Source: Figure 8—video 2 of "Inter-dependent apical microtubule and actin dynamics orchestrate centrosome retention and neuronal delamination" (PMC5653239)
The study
The authors image the developing spinal cord of chick embryos to learn how the cytoskeleton is organised at the apical end of neuroepithelial cells (the end at the ventricular surface), and how it behaves when newborn neurons detach from that surface.

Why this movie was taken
It follows the centrosome and the microtubules together in live tissue. Neural tubes were electroporated in the egg at stages HH10–12, incubated for about 18 h, then cut into transverse slices and cultured. Cells express PACT-TagRFP (red, centrosome), EMTB-GFP (green, a microtubule-binding protein) and Neurog2, which promotes neuronal differentiation and comes with a nuclear green label. No inhibitor is mentioned. Wide-field microscopy, maximum intensity projections of deconvolved stacks, one every 10 min; the printed clock runs from 0 to 360 min. Single panel, cropped to the apical region. An arrowhead marks the centrosome of interest; other red spots may be present. No scale is given for the video, and the direction of the apical surface is not labelled in the frames seen.

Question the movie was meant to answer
How do the centrosome and the apical microtubules behave over time, and where is one relative to the other?

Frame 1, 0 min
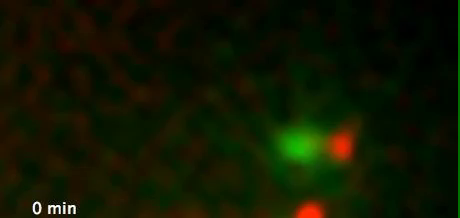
Neuroepithelial cells of the spinal cord span the wall of the neural tube, each ending in a narrow apical endfoot held to its neighbours by cadherin junctions lined with actin. In chick spinal cord the centrosome sits in that endfoot, where it anchors the primary cilium and nucleates a wheel-like microtubule array aligned with the junctional actin ring (PMC7892903). Neurog2 pushes cells toward neuronal fate. Earlier work showed that a newborn neuron constricts and severs its apical tip, shedding most of the ciliary membrane (PMC7252506) while keeping its centrosome as it withdraws. The experiment asks how the centrosome and apical microtubules are arranged and move relative to each other around this period.

At the start, this cell has one compact PACT-labelled centrosome immediately beside a dense patch of EMTB-labelled microtubules. The two are close but barely overlap, so the brightest microtubule accumulation is not centred on the centrosome. The patch is probably the endfoot's microtubule array seen from the side, because it is dense and compact at the end of the cell, where an array would be packed; thinner bundles would be expected in the process itself. The centrosome probably lies on the ventricular side, because the tissue beyond it is nearly signal-free, but unlabelled cells would look equally dark. A second PACT spot at the crop edge probably belongs to another cell. Nothing yet shows whether this cell is detaching.

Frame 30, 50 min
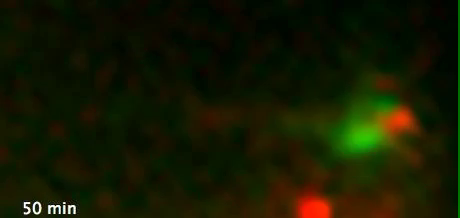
The cell keeps its centrosome at the tip of the microtubule array while the microtubules rearrange behind it. The EMTB-labelled patch is compact at first, stretches across the process by 20 min, rounds up by 30 min, then closes against the centrosome at 40 min. By 50 min a short arm reaches round one side of the centrosome, so the microtubules now partly cup it. Microtubules turn over within minutes, so growth, loss and sliding could all contribute at this sampling, though tilting of the endfoot could also reshape the projected patch.

The centrosome's early shift was shared by the neighbouring PACT spot, so it was probably tissue drift. From 30 to 50 min it advances toward the presumed ventricular side together with its microtubules. The neighbour is out of the crop at 30 min and only part of it shows at 40 min, but it does not advance by 50 min, so nothing here suggests withdrawal; how much of the advance is active is uncertain. A faint basal strand, clearest at 10 min, fits microtubules running along the elongated cell. Weaker PACT spots lie along the presumed surface from this centrosome at 10 and 30 to 50 min, probably centrosomes of neighbouring cells.

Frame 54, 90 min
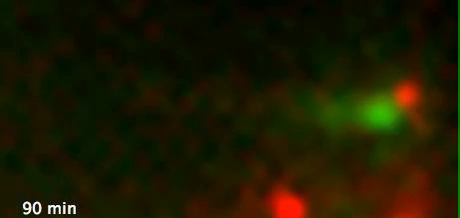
The cell keeps its centrosome at the leading tip of the process while the microtubules regroup behind it. The arm cupping the centrosome at 50 min is gone by 60 min, so that cup was transient. The EMTB patch then meets the centrosome through a short, tapered bridge, and at 80 and 90 min the two abut with little overlap. The densest microtubules thus stay just basal to the centrosome, perhaps in an array anchored beneath it rather than radiating evenly from it.

The PACT signal is stretched at 60 min and compact again by 70 min, possibly paired centrioles seen side-on, a tilt of the centrosome, or overlap with the faint spot still visible on the same flank. Centrosome and patch shift basally at 80 min and return apically by 90 min. Another PACT spot, at nearly the same apicobasal level along the presumed ventricular surface, makes both movements by similar amounts, so tissue drift explains them. The deeper neighbour continues basally at 90 min, so neighbouring cells do not all move together. Staying level with the surface neighbour argues against withdrawal of this cell. A dim EMTB tail now extends basally, possibly microtubules spreading along the process.

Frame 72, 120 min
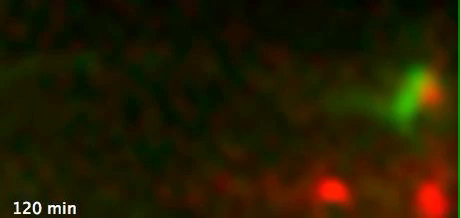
The cell reorganises its apical microtubules from a rounded patch behind the centrosome into a bar pressed against the centrosome's basal side. At 100 min the EMTB patch is dimmer and looser, and a brighter arm hooks over one flank of the centrosome. By 110 min the microtubules have regrouped into a dense oblong, and by 120 min this is a narrower bar lying obliquely across the process, with a thin strand trailing basally. EMTB and PACT now overlap more, so some microtubules may contact or curve around the centrosome. That could come from growth, sliding or bundling beneath the apical membrane, although overlap in a projection does not prove contact, and tilting could turn the patch edge-on.

The centrosome remains at the apical tip, with no sign of withdrawal. It ends further apically, but another centrosome along the presumed ventricular surface advances by almost the same amount and stays nearly level with it, so tissue drift explains the move. The deeper neighbour advances more. The dim PACT extension seen through 110 min remains unexplained.

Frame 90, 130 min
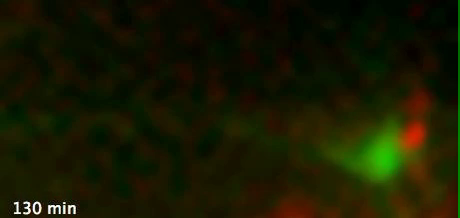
The cell converts its apical microtubules from the thin bar at 120 min back into a broad mass beside the centrosome, all within a single 10-min step. The EMTB patch is now a wedge that narrows basally into a short tail, as expected if microtubules funnel from the endfoot into the cell's slender process. Its densest part lies farther from the centrosome, basal and to one side, and most of the overlap with PACT is gone. The close apposition at 120 min was therefore brief, or a projection of an edge-on patch. Turnover and sliding are fast enough to do this, but rotation of the endfoot could contribute.

The centrosome stays at the apical tip. It shifts along the presumed ventricular surface and slightly basally, while the other centrosomes slip out of the crop in that same direction along the surface, so drift explains this better than withdrawal. A dimmer PACT spot now sits beside it. Weak spots lay on this same flank at 10 min and from 30 to 70 min, so it is probably another cell's centrosome coming back into focus or into line, although a separated centriole is not excluded.

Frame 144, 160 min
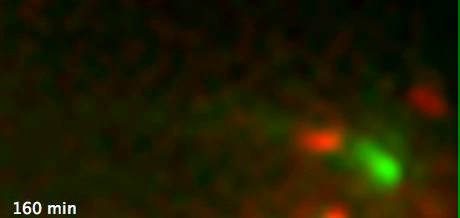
The centrosome switches sides of its microtubules, going from the apical tip of the array to its basal side, the first movement here that looks like withdrawal. At 140 min PACT is superimposed on the EMTB patch. By 150 min the centrosome has jumped clear to the basal side of the patch, and by 160 min it lies slightly further along the presumed process. The dim PACT spot at the ventricular side stays almost level through the jump, so drift alone cannot explain it; the deeper neighbour is cut by the crop and is a poor reference here.

The microtubule mass stays near the presumed ventricular side at 150 min, so the centrosome is not simply riding with it. By 160 min the mass is an oblique bar pointing toward the centrosome, as if microtubules still link them. The endfoot array in this tissue is wheel-like and aligned with the junctions (PMC7892903), so the centrosome could be passing down through its middle as the tip narrows. Passage beside the array would look alike in projection. Dynein pulling or actomyosin contraction could move it, but neither is visible here.

The dim PACT spot stays apical as the bright one leaves. Weak spots were seen on that flank well before the crossing, so it is probably another cell's centrosome rather than a centriole left behind. Detachment itself is not shown.

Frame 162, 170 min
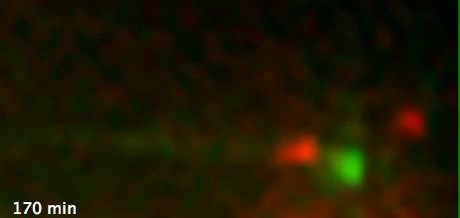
The cell keeps its centrosome basal to the main microtubule mass while that mass draws in behind it. The oblique EMTB bar shortens into a dimmer, compact block, and its centre moves closer to the centrosome. Microtubules may have been lost from the bar's apical end or slid basally, but rotation of the endfoot or a change in focus could also shorten and dim it.

The centrosome shifts basally again, but the dim apical PACT spot moves basally by nearly as much, so their separation hardly changes. Most of this step is therefore probably tissue drift, and any withdrawal has slowed or paused. The EMTB mass moves basally more than either spot, so it now seems to be catching up with the centrosome.

A faint EMTB strand lies basal to the centrosome and roughly in line with it, as expected if microtubules run along the cell's slender process. The reversed order has now persisted from 150 to 170 min, so it is not a single-frame effect, but detachment is still not shown.

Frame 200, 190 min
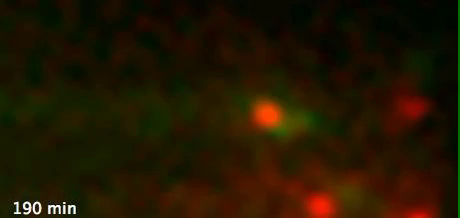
The cell's dense apical microtubule mass fades as it draws basally with the centrosome. At 180 min the EMTB signal is a dimmer crescent across the process, joined to the centrosome by a faint bridge, and it has moved basally about as far as the centrosome. By 190 min what remains partly overlaps the centrosome and extends as a short tail on its apical side. Since 170 min the total EMTB signal has fallen by almost half and its peak by more, so part of the array probably disassembled or spread out, which microtubule turnover could easily do in this time. PACT stays bright, so general signal loss is unlikely, but part of the array could have left the imaged volume or been cut off; no separate EMTB-rich fragment is evident.

From 170 to 180 min the centrosome moves basally while the dim apical PACT spot shifts slightly apically, so withdrawal resumes after the pause. From 180 to 190 min a PACT spot in probably another cell moves basally about as far, making drift a likely contributor. The remaining microtubules trail the centrosome, as expected for a retracting process, but severing is not visible.

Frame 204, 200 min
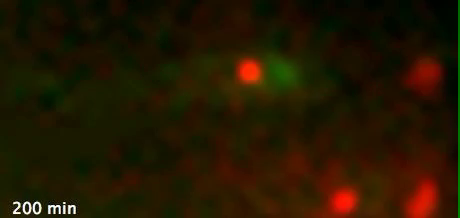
The centrosome withdraws further, and a compact microtubule patch follows on its apical side. PACT moves basally while the dim apical spot and the spot in a neighbouring cell both move apically, so the gap to each widens. This is the clearest support for withdrawal since 140–150 min, because drift along the apicobasal axis would not separate them. The larger sideways shift is mostly shared by the dim apical spot, so it is probably tissue movement or bending of the process.

The EMTB tail that overlapped the centrosome at 190 min is now a rounded patch just apical to it, with less overlap. Its total and peak signal are unchanged from 190 min, so the microtubules have not regrown: the same remnant has been compacted, or has separated from the centrosome in projection. The loss that ran from 160 to 190 min has therefore paused. The patch also shifts slightly basally, so centrosome and microtubules now seem to travel together, probably within the retracting tip. No abandoned apical fragment or severing is visible.

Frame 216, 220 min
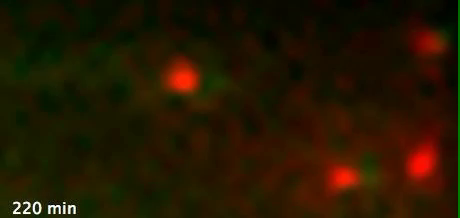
The centrosome withdraws decisively into the tissue, faster in the second 10 min. From 200 to 210 min it moves basally about twice as far as two neighbouring PACT spots, so drift contributes, although the dim apical spot moves apically. From 210 to 220 min it moves much farther basally while those two neighbours shift slightly apically. They end almost where they began along the apicobasal axis, so drift cannot account for the net movement. Actomyosin-driven retraction or dynein pulling could, but neither is labelled.

The EMTB patch collapses to a haze by 210 min, losing more than two-thirds of its signal in one step, the sharpest loss so far, and is a small, weak patch at 220 min, still just apical to the centrosome at a similar distance. This supports the two travelling together, probably in a retracting tip, while microtubules are lost or spread out; defocus could add to the dimming. The loss comes just before the longer basal step, but one sequence cannot show that it permits it. No EMTB strand visibly links the centrosome to the ventricular side, consistent with detachment but not proof at this brightness. Faint EMTB patches beside two neighbouring centrosomes probably belong to those cells.

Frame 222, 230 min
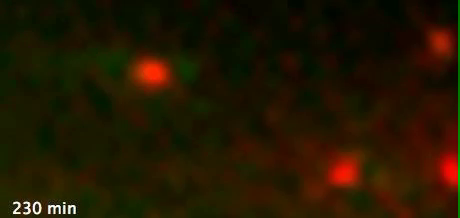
The centrosome keeps withdrawing into the tissue, and the small EMTB patch still follows on its apical side. PACT moves clearly basally, while one neighbouring centrosome barely shifts and two others move apically, so common tissue drift cannot explain this. The neighbours do not move together, which suggests that each sits in its own cell or endfoot.

The EMTB patch moves basally by nearly the same amount, and its gap to the centrosome hardly changes despite the large displacement. This strengthens the idea that both are carried in one retracting process, with the patch perhaps marking microtubules in its trailing tip. Shortening of the process by actomyosin would move them together; dynein pulling on the centrosome alone would more likely widen the gap, unless microtubules tether the two.

A faint EMTB haze now lies just basal to the centrosome, possibly microtubules running toward the cell body, though it is barely above background. No EMTB-labelled link to the ventricular side is visible, but severing itself is still not shown.

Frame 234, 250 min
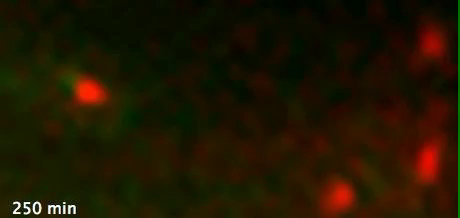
The centrosome withdraws in a stop-and-go manner: it slips back apically by 240 min, then moves far into the tissue by 250 min. Neighbouring centrosomes shift apically much less in the first step and basally far less in the second, so drift explains only part of either movement. The cell may relax or be tugged back before a stronger pull, as in pulsed actomyosin contraction, but neither force nor actin is visible. The long jump is spanned by a single interval, although no other bright PACT spot nearby competes for its identity.

The EMTB patch that followed apically is no longer distinct. At 240 min only weak signal flanks a flattened PACT spot, and at 250 min a faint EMTB strand lies on its basal, leading side, perhaps microtubules running toward the cell body. The stable trailing patch inferred at 230 min was therefore short-lived, or has left focus. A faint haze apical to the centrosome could be residual microtubules. No link to the ventricular side, and no severing, is visible.

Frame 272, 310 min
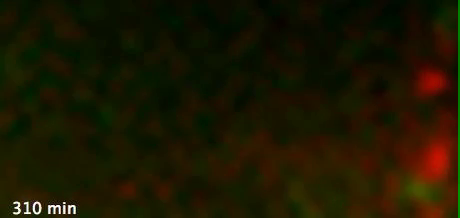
The cell carries its centrosome deep into the tissue and out of the imaged region, completing the withdrawal that this movie can show. PACT moves far basally by 260 min and nearly as far again by 270 min, when it reaches the edge of the crop. Its trailing edge, still in view, then advances only about a quarter as far per 10 min until 290 min, and the spot is absent by 300 min. Two neighbouring centrosomes stay at the ventricular surface throughout, one sliding along it. A third drifts basally but far less, then stops and leaves the crop by 310 min, so this is not tissue movement.

The leading EMTB strand at 250 min is gone by 260 min, so it was transient. A faint EMTB patch instead lies well apical to the centrosome, then a fainter haze appears more basally behind it. Some microtubules may therefore still trail in the retracting process, only loosely linked to the centrosome, which softens the 250 min view that the trailing array was lost. The slowing of the trailing edge suggests retraction is easing, but severing is never visible. EMTB near a remaining ventricular centrosome probably marks that neighbour's own apical microtubules.

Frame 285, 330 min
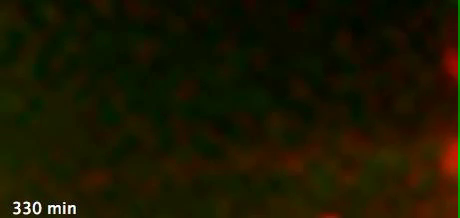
The withdrawn centrosome does not return to the apical region, so retraction has not visibly reversed. With the cell's PACT spot still out of view, these frames cannot say whether it is moving, has stopped, or whether the apical tip was severed.

The two neighbouring centrosomes remain at the presumed ventricular side. Both shift apically together, mostly by 320 min, until the crop cuts them. They also move in the same direction along the surface in that step, so tissue drift explains this better than active movement in each cell. This opposes the withdrawn cell's earlier path, again separating retraction from drift.

The compact EMTB patch beside one neighbour loosens into a haze by 320 min and is weaker at 330 min. That cell's microtubules may be dispersing, although defocus or cropping could contribute. Its centrosome stays apical, so losing a dense patch need not mean withdrawal.

A PACT spot enters the crop more basally at 330 min, close to where the deeper neighbour was last seen at 300 min. It is probably that neighbour drifting back into view, not the withdrawn centrosome returning.

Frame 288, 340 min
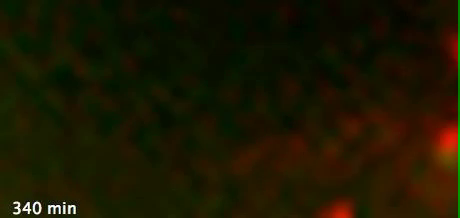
The tissue slides along the presumed ventricular surface, carrying several cells' centrosomes together, while the withdrawn centrosome does not reappear. Both apical neighbours shift the same way by similar amounts, and the PACT spot entering the crop more basally advances in that direction too. Its spacing from the brighter apical neighbour now matches that of the deeper neighbour seen at 300 min, so it is very probably the same cell's centrosome carried back into view by drift, not active return of the withdrawn one.

One neighbour again has a small, distinct EMTB patch against its centrosome, on the flank along the surface rather than directly basal. This weakens the 330 min suggestion that its microtubules were dispersing: they may have regathered, or simply come back into focus or into the crop. Its PACT spot is also better defined, which favours an imaging contribution. This centrosome remains apical, so rearranging nearby microtubules does not by itself mean that a cell is withdrawing.

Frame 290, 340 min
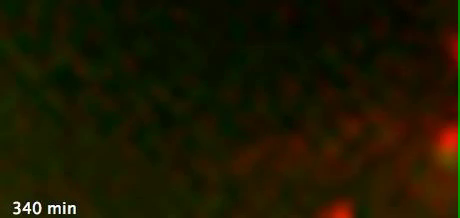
No biological change can be read here: the clock still says 340 min, and the PACT-labelled centrosomes and the small EMTB patch beside one of them are the same as before. This is the same 10-min time point held on screen, so it gives no evidence that the cells have paused.

It also cannot confirm that the neighbour's microtubules have stably regathered, because the patch's persistence here is not a second observation. Regrowth or regathering of microtubules and a return into focus or into the crop both remain possible. The withdrawn cell's centrosome is still not identifiable in view; the more basal PACT spot is very probably the deeper neighbour that left the crop after 300 min. The next time point is needed to test whether these cells keep drifting together or move separately.

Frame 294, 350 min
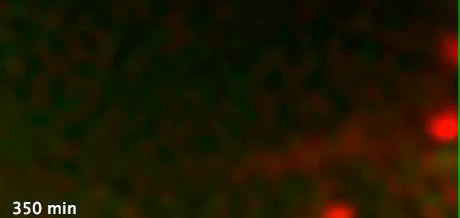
A neighbouring cell moves its centrosome along the presumed ventricular surface and away from its microtubule patch, while the withdrawn cell's centrosome stays out of view. This neighbour's PACT spot shifts mainly along the surface and slightly basally. The other apical centrosome and the more basal PACT spot barely move that way, so shared drift does not explain it. The centrosome may be sliding within its endfoot, or the endfoot may be shifting or tilting.

The EMTB patch stays roughly in place as a slightly dimmer haze, so the gap to the centrosome widens. PACT is brighter and rounder here, partly because less of the spot is cut by the crop, and the EMTB dimming is too small to separate dispersal or disassembly of microtubules from a change in focus. A mainly sideways move is still no sign of withdrawal.

The more basal spot, probably the deeper neighbour seen earlier, has nearly stopped, which fits its advance by 340 min being drift.

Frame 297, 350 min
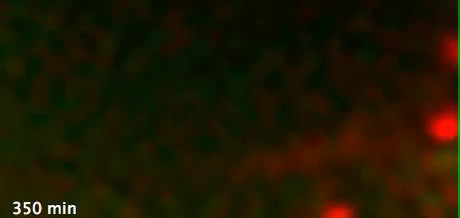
The cells show no new behaviour here: the clock still reads 350 min, and the PACT-labelled centrosomes and the dim EMTB haze near one of them are unchanged. This is the same time point held on screen, so it does not show that the centrosomes have paused or that the neighbour's microtubules have settled into a dispersed state.

The neighbour's sideways centrosome shift and the wider gap to its microtubules therefore still rest on one 10-min step. Sliding of the centrosome within the endfoot and tilting of the whole endfoot both remain possible. The withdrawn cell's centrosome is still not identifiable in view, so these frames add nothing on whether its retraction continues or its apical tip was severed. The 360 min time point could show whether the neighbour's gap persists or closes again.

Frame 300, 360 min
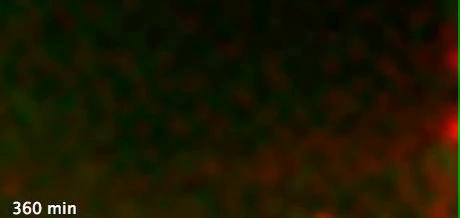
The neighbouring cell keeps its centrosome apical and apart from its microtubules, so the gap seen at 350 min persists into a second time point. Its PACT spot shifts apically until the crop cuts it, reversing the slight basal move at 350 min, while the EMTB haze stays roughly in place, still mainly on its flank along the surface and now slightly basal to it. The centrosome may be moving within the endfoot, or the endfoot may be tilting.

The other apical centrosome and the more basal PACT spot shift along the surface in the same direction by similar amounts, which nearly carries the basal spot out of the crop, so drift in that direction is likely. It may also move basally, but too little of it remains in view to tell. The neighbour beside the haze follows this sideways shift much less clearly, so its cell again seems to move somewhat separately, though bending of the tissue could contribute.

The withdrawn centrosome never reappears, so no reversal is seen by 360 min. Overall, its microtubules kept reorganising, mostly close to it, before and during early withdrawal, then became faint and only loosely associated; severing of the apical tip was never visible.

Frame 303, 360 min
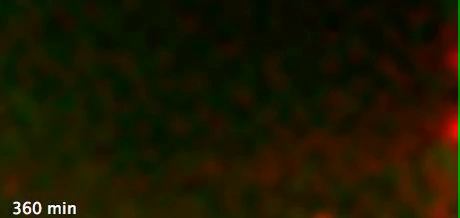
The cells show no further behaviour here: the clock still reads 360 min, and the PACT-labelled centrosomes and the dim EMTB haze beside one of them are unchanged. This is the final time point held on screen, so it does not show that the centrosomes have stopped or that the neighbour's microtubules have settled.

The neighbour's gap between centrosome and microtubules therefore still rests on two time points, 350 and 360 min, and both sliding within the endfoot and tilting of the endfoot remain possible. The withdrawn cell's centrosome is still out of view. The recording thus supports sustained withdrawal from the apical region without a visible return, but leaves open whether the cell severed its apical tip and where its centrosome finally came to rest.

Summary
Neuroepithelial cells keep their centrosome in an apical endfoot, where in chick spinal cord it nucleates a wheel-like microtubule array aligned with the junctions (PMC7892903). Earlier work showed that newborn neurons constrict and shed the apical tip but retain the centrosome. In this cell, the centrosome stayed at the presumed apical end from 0 to 130 min, nearly level from 70 to 120 min with another centrosome at the surface, while a dense EMTB-labelled microtubule patch, mostly just basal to it, repeatedly changed shape: a transient cup at 50 min, a bar at 120 min and a wedge at 130 min. At 140 min the two were superimposed, and by 150–160 min the centrosome lay basal to the patch.

The centrosome then withdrew unevenly. The EMTB signal fell by almost half from 170 to 190 min, held steady to 200 min, then lost more than two-thirds by 210 min, leaving a weak patch that trailed the centrosome at 220–230 min. After a brief apical slip at 240 min, the centrosome moved far basally and left the view by 300 min, while two neighbouring centrosomes stayed near the surface and a third moved far less, so drift cannot explain its path. It did not visibly return by 360 min. Actomyosin contraction or dynein pulling could drive this, but neither was labelled.

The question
The movie answers partly. Centrosome and microtubules stay close but are rarely concentric: the densest EMTB signal lies basal to the centrosome at 0 min and through most frames to 130 min, overlaps it at 140 min, and lies apical to it at 150–180 min. At 190 min the remnant partly overlaps the centrosome and extends apically, and a patch follows on the apical side at 200–230 min, then becomes faint and loosely associated at 240–270 min. The array reshapes between 10-min frames. The movie therefore shows a reversal of order and eventual withdrawal. It does not show whether microtubules attach to the centrosome, encircle it or move it, because projections lose depth. The apical direction is inferred, and neither membrane nor severing is visible.

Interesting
1. The centrosome and microtubule patch reverse order at 140–160 min, before the large retraction. The centrosome may slip down through the wheel-like array, or past it, as withdrawal begins. Confidence is fairly high for the reversal: the order persists, the dim PACT spot that stays apical barely moves during the jump, and weak spots lay on that flank before it. Confidence is low for passage through the array. Fast 3D imaging with membrane and junction markers would test this.

2. Withdrawal is stop-and-go, with a near pause at 170 min, an apical slip at 240 min and a long move by 250 min. Measured against a neighbour at the surface, it averages more than twice as fast from 210 to 260 min as from 150 to 210 min. This could reflect pulsed contraction against an elastic process. Confidence is moderate for the uneven motion, low for the cause. Imaging myosin and actin every minute, with myosin or dynein inhibition, could separate the mechanisms.

3. Microtubule loss precedes the fastest withdrawal: the tracked cell's patch collapses by 210 min, just before the longest basal steps, with no regrowth at 200 min. Yet a neighbour's patch weakens at 320–330 min while its centrosome stays apical. Confidence is moderate for the order in this one cell and low for a causal link, because focus and cropping interfere. Plus-end tracking or local microtubule depolymerisation could test whether loss permits retraction.

